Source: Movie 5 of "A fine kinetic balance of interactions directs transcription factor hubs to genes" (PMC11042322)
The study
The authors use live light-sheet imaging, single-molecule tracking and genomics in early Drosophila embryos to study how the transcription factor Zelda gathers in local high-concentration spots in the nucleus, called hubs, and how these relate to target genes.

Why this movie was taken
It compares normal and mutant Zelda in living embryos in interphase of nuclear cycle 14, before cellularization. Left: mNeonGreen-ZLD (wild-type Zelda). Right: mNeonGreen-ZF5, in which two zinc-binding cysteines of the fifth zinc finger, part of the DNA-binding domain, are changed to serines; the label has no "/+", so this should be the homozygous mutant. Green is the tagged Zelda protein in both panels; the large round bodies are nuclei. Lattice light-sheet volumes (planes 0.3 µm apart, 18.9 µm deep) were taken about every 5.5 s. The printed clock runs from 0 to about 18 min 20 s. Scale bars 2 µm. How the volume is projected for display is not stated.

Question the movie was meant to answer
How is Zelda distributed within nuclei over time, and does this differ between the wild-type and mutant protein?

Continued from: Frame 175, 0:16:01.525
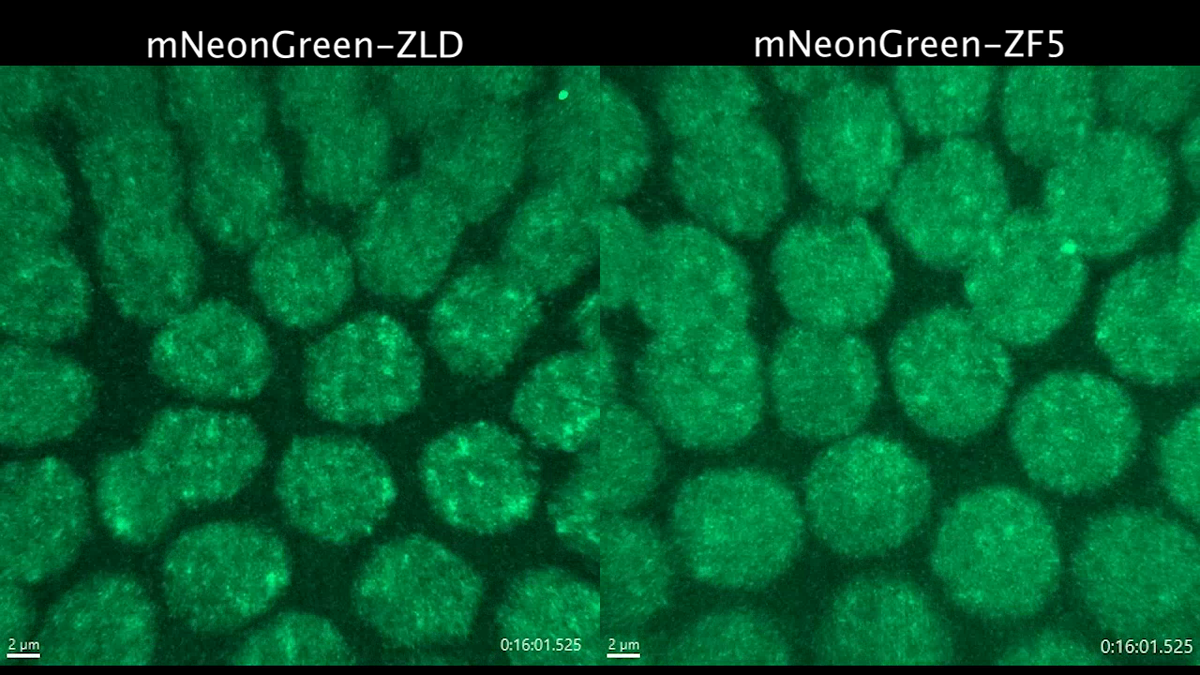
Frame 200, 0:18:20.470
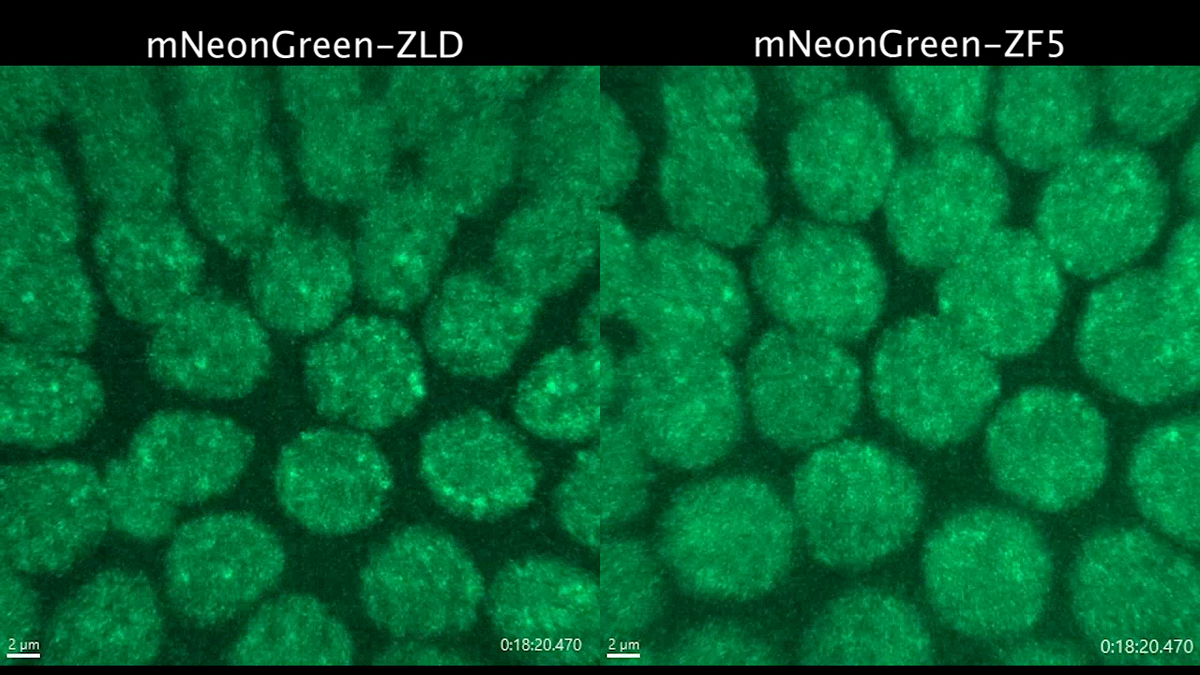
Zelda is still exchanging and regathering as the recording ends, with no sign that either protein has settled into a fixed pattern. Mutant ZF5 accumulates briefly in scattered nuclei: one builds a bright interior focus by about 22 s and loses it within the next 22 s, while two others show compact edge foci at about 95 s that have weakened 22 s later. A fourth keeps gathering protein within its interior, as a patch, then a streak, then a compact focus, for about 50 s before it fades. Residual DNA contact or partner proteins probably recruit this protein, though rotation remains possible.

Wild-type Zelda again occupies more places per nucleus, about twice as many bright spots as ZF5. The brightest nucleus ends with several foci along one edge, and a neighbour with a compact edge focus. Both proteins stay nuclear throughout, so across these 18 minutes the mutant mainly differs in how widely and strongly it accumulates, as weaker DNA binding would predict.

The small wild-type nucleus that adjoined the vanished one now shrinks and dims where it meets its other neighbour, probably by moving deeper in its turn. ZF5 nuclei move about 0.7-2 µm, wild-type nuclei mostly under 1 µm.

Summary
Zelda enters nuclei, binds its DNA motifs and helps open enhancers as the zygotic genome activates. Molecules stay bound for only about 5 s (PMC6307861), so a lasting local accumulation needs continual recruitment. Both proteins stayed nuclear throughout these 18 minutes of cycle 14. Nuclei widened from about 5.3 µm to 6.5-6.8 µm by 3 min, probably post-mitotic swelling; wild-type nuclei then levelled off near 6.9 µm, while ZF5 nuclei kept widening to about 7.5 µm. The shared cytoplasm first carried the nuclei one way, turned at about 1:20-1:45 and, most clearly in the ZF5 embryo, carried them back, as in the known yo-yo movement after syncytial mitoses (PMC8641897). Mutant nuclei passed their starting line at about 3:30 and went on, so regional flow or embryo drift may add to this; movement was slow after about 4:30.

Wild-type Zelda began patchy, formed sharper foci by 2 min, then kept rearranging into many clumps, somewhat fewer around 8-9 min and most again at the end. Mutant ZF5 was smoother but gathered at a few sites, some for seconds. One accumulation was almost unbroken for nearly three minutes (about 4:30-7:15). A wild-type edge focus came and went at one site for at least four minutes (about 7:10-11:20). From about 13:40, several wild-type nuclei looked more oval or overlapped more, through elongation, tilt or depth.

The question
The movie answers partly. Zelda is unevenly distributed throughout, and much of its pattern changes within seconds. Wild-type nuclei hold about twice as many bright spots as ZF5 nuclei at the start, through the middle and at 18:20, with about 1.3-fold higher fine-scale contrast. The difference is widest around 2-3 min. The study's wider views of both proteins also show ZF5 as smoother in cycle 14. The mutation therefore weakens accumulation without abolishing it, as reduced DNA binding would. ZF5 foci can be bright (2:23, 3:34) and lasting, and wild-type sites recur too, so lifetimes do not clearly separate the proteins. One embryo each, an unstated projection and nuclear rotation limit the comparison; target genes are unmarked.

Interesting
1. Nuclei of both genotypes repeatedly gather protein at one or two favoured sites, in ZF5 sometimes on the same side of neighbouring nuclei (3:51). Partner proteins, residual binding, or a body such as the histone locus body could recruit it, in similarly oriented chromosomes. Recurrence is fairly sure, the cause is not. Test with histone-locus-body and locus markers, three-dimensional tracking and single-molecule residence times.

2. Nuclei widen about 1.3-fold in 3 min, roughly doubling in volume if spherical, while average nuclear signal falls by only about a tenth in wild type and hardly at all in ZF5. Total nuclear Zelda therefore probably rises through import or synthesis. ZF5 nuclei end larger, perhaps because they are less crowded or lie elsewhere in the embryo. Confidence is modest, because projection and display affect brightness. Test by integrating calibrated three-dimensional signal, photoconverting the cytoplasmic pool and matching nuclear density.

3. One wild-type nucleus shrinks steadily from about 6.3 µm at 4 min to 3 µm at 13:42 and vanishes by about 14:50 without dimming much on the way; its neighbour then shrinks. They could be sinking from the cortex, as damaged nuclei do, or being squeezed out by crowding. Sinking is plausible but unproven. Test with deeper stacks plus histone, centrosome and DNA-damage markers.

